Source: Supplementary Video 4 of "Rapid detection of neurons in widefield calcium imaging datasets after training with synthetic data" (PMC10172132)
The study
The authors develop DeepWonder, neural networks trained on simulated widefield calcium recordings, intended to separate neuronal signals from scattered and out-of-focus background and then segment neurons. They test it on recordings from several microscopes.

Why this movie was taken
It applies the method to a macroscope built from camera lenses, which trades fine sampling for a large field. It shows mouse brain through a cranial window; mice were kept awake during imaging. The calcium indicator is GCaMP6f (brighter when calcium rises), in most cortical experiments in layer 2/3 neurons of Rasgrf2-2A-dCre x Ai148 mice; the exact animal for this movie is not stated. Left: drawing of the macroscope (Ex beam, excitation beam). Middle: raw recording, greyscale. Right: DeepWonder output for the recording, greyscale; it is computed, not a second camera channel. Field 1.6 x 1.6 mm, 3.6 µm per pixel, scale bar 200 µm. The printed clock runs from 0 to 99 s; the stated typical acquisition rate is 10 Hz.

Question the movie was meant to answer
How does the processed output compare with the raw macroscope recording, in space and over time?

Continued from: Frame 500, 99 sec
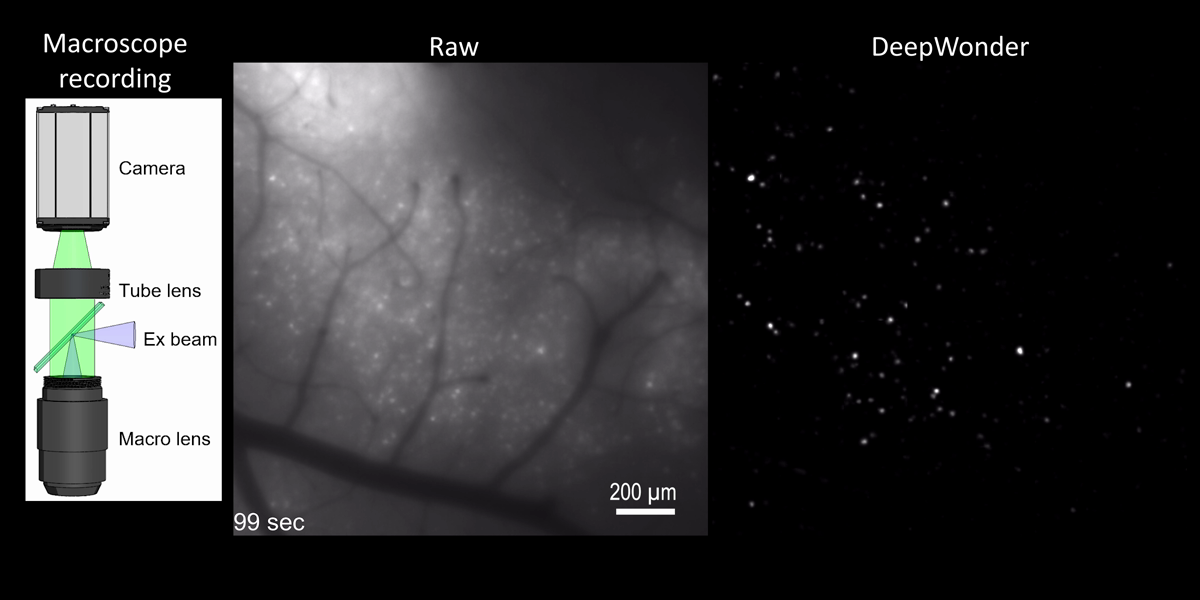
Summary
Spiking lets calcium into cortical neurons, where it binds GCaMP6f. Brightness rises and fades as calcium is cleared, giving a slowed trace of firing. Over 99 s these neurons, probably layer 2/3 cells, mostly fire in staggered turns, with about 45–50 of some 800 detected cells active at a time. One episode dominates: activity climbs from 39 s to about 160 active cells near 44–45 s and returns to about 55 only by 55 s, while its members change from central cells to the left cluster at 43 s and then a group right of the left-hand long vessel. Briefer shared recruitments stand out from chance overlap at 6 s (central and right), 25–26 s (most of the field) and 58–60 s; the first second and a half is also dense. Smaller rises, as at 17, 68–75 and 81–83 s, could be coincidence. The diffuse glow rises with the population, by 15–25% in nearly all tissue at the peak. Vessels stay in place to within about 1 µm, arguing against sideways movement. Shared input, arousal or local excitation could drive this; none was measured.

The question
Partly answered. In space, the output removes vessels and diffuse glow and leaves compact spots matching many somata in the raw view; 0 and 45 s show this best. In time, most spots follow the raw light at the same place once local background is removed (median correlation 0.83, near zero when the traces are shifted in time); the dimmest agree less (about 0.6). Clear examples are the edge cell at 3–5 s, the sustained cell at 13–17 s and the cell left of the right-hand vessel at 99 s. The time courses are not identical: transients fall to half in about 0.8 s in the output but 1.6 s in raw. Resting light is suppressed too: the looped-vessel cell nearly vanishes from the output by 94 s but stays visible in raw. So the output favours cells whose calcium is changing, and it also discards the glow's own changes. Because the output is computed from the raw recording, this agreement is not an independent test. A companion movie shows two-photon views beside the output for other fields, but nothing here reveals missed cells, especially in the saturated patch.

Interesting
Active periods recur with changing membership, and even close neighbours separate (27–29 s, 73–77 s). This could mean shared drive reaching shifting local groups. I am fairly sure of the turnover and of shared recruitment at 6, 25 and 39–50 s, unsure of the cause. In other mice, rapid changes in behavioural state are coupled with broad changes in cortical excitation (PMC10238096). Test: record running, whisking and pupil size alongside.

Cortex beyond the right-hand vessel looks quiet but is probably not exempt. Few cells are detected there and they are dim, yet about 13% of them are active at the peak against 4% in quiet times, close to 14% and 7% between the central and right-hand vessels, and its glow rises as much. Confidence is moderate that the difference is mainly detection. Test: map expression and illumination, and repeat with two-photon imaging.

The glow brightens across the field during the largest burst, most around the left cluster. Scattered light in widefield imaging gathers from a large volume of tissue, including axons and dendrites (PMC7647397), so neuropil and out-of-focus activity are likely sources. Blood absorption also changes fluorescence, but in calcium-insensitive GFP mice by only around 1% at the start of running (PMC12119086). Confidence is high in the brightening, moderate in its source. Test: add a calcium-independent reference wavelength, reduce exposure to avoid saturation, and compare with soma-targeted GCaMP.

Raw transients are slow: even the fastest tenth or so take about a second to halve. That could reflect spike trains, slow calcium clearance or processing of the movie, so brightness lasting 1–2 s alone does not prove repeated spiking; signals that keep climbing or hold for many seconds are better evidence. Test: record spikes from the same cells.

